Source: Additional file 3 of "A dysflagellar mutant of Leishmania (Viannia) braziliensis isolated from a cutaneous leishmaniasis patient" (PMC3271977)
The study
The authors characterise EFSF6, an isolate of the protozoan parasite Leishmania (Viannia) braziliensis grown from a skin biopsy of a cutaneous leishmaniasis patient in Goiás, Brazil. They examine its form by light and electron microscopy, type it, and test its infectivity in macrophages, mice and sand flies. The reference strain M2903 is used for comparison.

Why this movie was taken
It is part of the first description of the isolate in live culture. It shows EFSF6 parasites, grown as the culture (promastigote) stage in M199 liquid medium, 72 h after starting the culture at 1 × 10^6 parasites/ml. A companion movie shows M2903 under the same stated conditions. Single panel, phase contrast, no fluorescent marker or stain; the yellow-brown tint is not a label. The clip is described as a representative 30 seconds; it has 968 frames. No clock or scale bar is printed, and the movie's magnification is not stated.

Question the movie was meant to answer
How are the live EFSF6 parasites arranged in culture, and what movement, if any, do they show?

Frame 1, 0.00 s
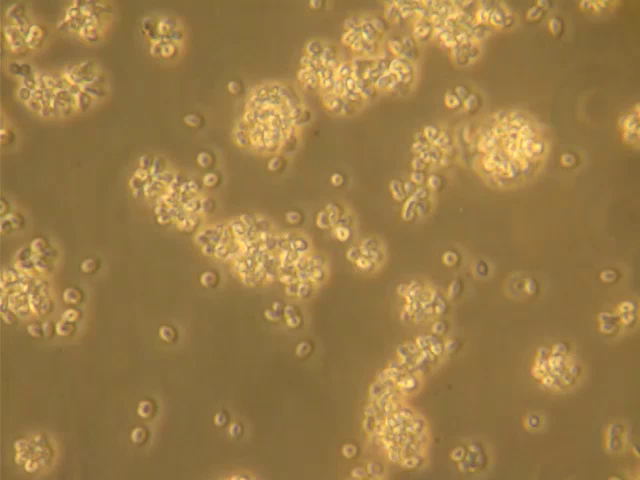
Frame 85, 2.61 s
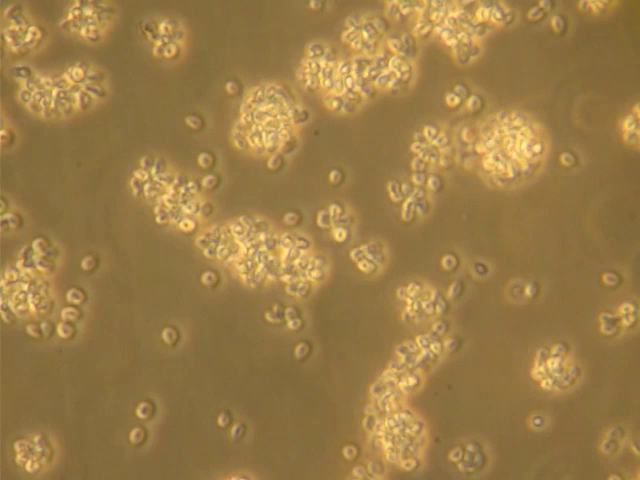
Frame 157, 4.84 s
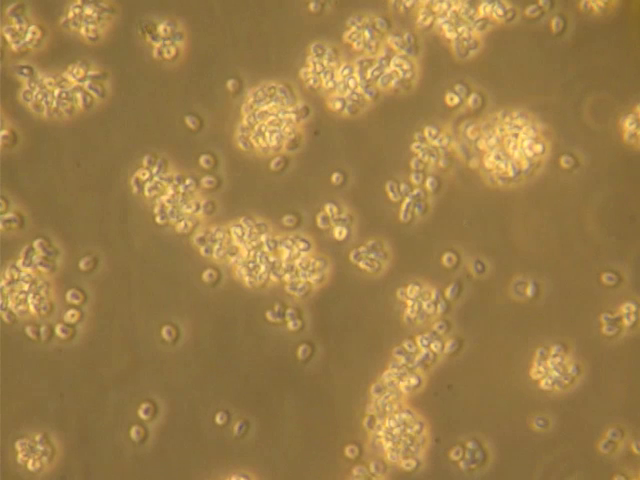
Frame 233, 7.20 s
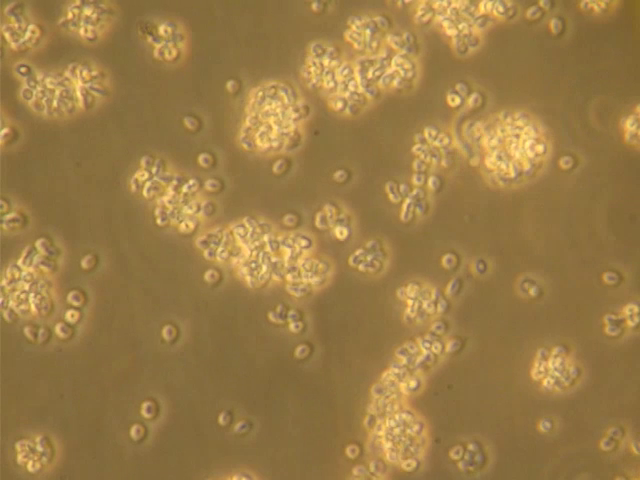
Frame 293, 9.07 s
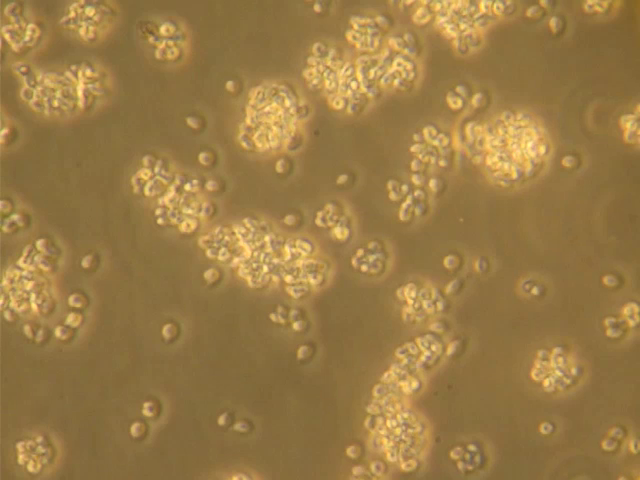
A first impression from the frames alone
No single cell swims in 30 s, and the same cells have unusually short bodies. Seen: every lone cell I can follow stays in its neighbourhood (0.00, 14.35, 30.00 s), turning and drifting without a sustained run, and most bodies are short ovals or rounds. Known: Leishmania promastigotes usually are slender and swim by flagellar beating, and the notes record that some M2903 single cells do cross the field under the same stated conditions. Free cells failing to swim means clumping alone cannot explain the immobility. Inference: one defect in building or driving the external flagellum could give both short bodies and loss of swimming, in a parasite taken from a human lesion. That would raise the question of how it passes through the sand fly, where the flagellum anchors and moves the parasite. A stressed, ageing or amastigote-like form is the main alternative.

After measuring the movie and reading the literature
Loose parasites do not swim, as authors reported
In the one available clip of this patient-derived Leishmania strain, none of 35 loose cells or tiny groups swims in 30 seconds, which is what the original paper reported and linked to a stunted flagellum.

What cannot be tested comes first: these files hold one EFSF6 movie, with no scale, no killed cells, no viability stain and no view of the flagellum. The cause is therefore not visible here, and the claim covers only the cells counted.

Leishmania promastigotes normally swim with one long flagellum. The first reader noticed that lone EFSF6 cells never swim and look short, and proposed one defect in the external flagellum.

The lack of swimming is real. None of 35 lone cells or groups of two to three swam in 30 s; the largest excursion was 23 px, from a body changing focus. Among the first 21, spread grew as in passive diffusion (median exponent 0.98; 0 of 21 above 1.2). Simulation shows this test would catch propulsion of 2 px/s almost always, but 1 px/s in only 36% of cells, so feeble propulsion remains possible. The same tracker on M2903 found 7 of 22 superdiffusive cells, and moving objects crossed 25% of its open background against 0.18% in EFSF6. Against a simple contrast, 15 of 22 M2903 cells did not pass that cutoff either, and its median exponent was also 0.98: the strains differ in having swimmers, not in every cell.

Shape holds only in part. EFSF6 bodies are stubbier and wider at four of four thresholds, but shorter at one of four, and a cruder measure even made them longer. Some round outlines are spindles seen end-on, and electron micrographs show mostly fusiform or pyriform bodies.

The explanation is the paper's own. Its title names a dysflagellar mutant and its text, citing this movie, reports fine vibration without significant displacement. Its figures show a knob in place of a flagellum, a stub and an axoneme ending in a disorganised bulge. Growth like M2903, infection of macrophages and mice, and parasite DNA in sand flies to 96 h argue against dying cultures, though not for each filmed cell. That the same defect makes the body stubby is inferred. Engineered L. mexicana without IFT140 lose the external flagellum, movement and body length, but grow slowly, unlike EFSF6.

The nearest paper is the source itself. What remains new is a count and a diffusion measurement for a published statement. The finding is real, but already reported and explained.

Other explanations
(1) Dying or stressed cells, about 4%: passive motion alone cannot exclude it and no viability test was made on these cells. Against, at culture level only: growth curves like M2903, infection of macrophages and mice, DNA in sand flies.
(2) Persistent amastigote-like form, about 5%: round bodies and a stub fit; Fig. 5 amastigotes have a rudimentary flagellum. Against: stable form at 22-26 C over two months, SEM bodies mostly fusiform or pyriform, disorganised axoneme tip.
(3) Sticking to the glass or to neighbours, about 2%: free cells show linear MSD with no plateau up to 16 s and turn in place.
(4) Culture age or density, about 2%: stated 72 h and inoculum are the same in both movies; form unchanged in log and stationary phase. Not tested for motility.
(5) Imaging artefact, under 1% for the lack of swimming: checks. Focal depth differs between the movies and could bias shape.
(6) Apparent shortness from end-on viewing: true for some cells and not ruled out as part of the length difference; the aspect-ratio difference holds at 4 of 4 thresholds and dried, stained cells also look stubbier.

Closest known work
Nearest: PMC3271977 (opened, text and all six figures): same isolate, same movie, same finding, same proposed cause. What is left as new is only numbers for it: 0 of 35 swimming and a diffusion exponent in 21.
PMC6615630 (opened at passages): L. mexicana knockouts of IFT88, IFT122B, IFT139 have no visible external flagellum and the most severe motility loss; used a formaldehyde-killed reference for sedimentation and Brownian motion; cites this isolate. Differs: engineered mutants, another species.
PMC6282073 (opened at passages): IFT140 deletion, no external flagellum, shorter cells, lack of movement, slower growth. Differs: engineered; EFSF6 grows normally.
PMC4519146 (opened): L. donovani IFT140 mutant, no external flagella, normal viability and growth.
PMC12233823 (opened at passages): aflagellate IFT88 mutants avirulent in mice, paralysed PF16 mutants infective; cites this isolate. EFSF6 differs in being infective.

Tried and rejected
Repeated frames and stage drift as the cause: rejected. Swimmers missed by the first picking: 14 more objects tracked, none swam; no parasite streaks in the maximum projection, only a tiny speck's trail, far smaller than a parasite. One-frame segmentation included the halo, kept 8 EFSF6 singles, and made EFSF6 look longer; replaced by the time-based measure, then tested at four thresholds, where reduced length survived at only one. The claim 'unusually short' is therefore narrowed to 'stubbier'. Conversion to micrometres and comparison with theoretical diffusion dropped for want of a scale. Five searches gave no other natural aflagellate Leishmania isolate among the titles and openings listed; not an exhaustive search.

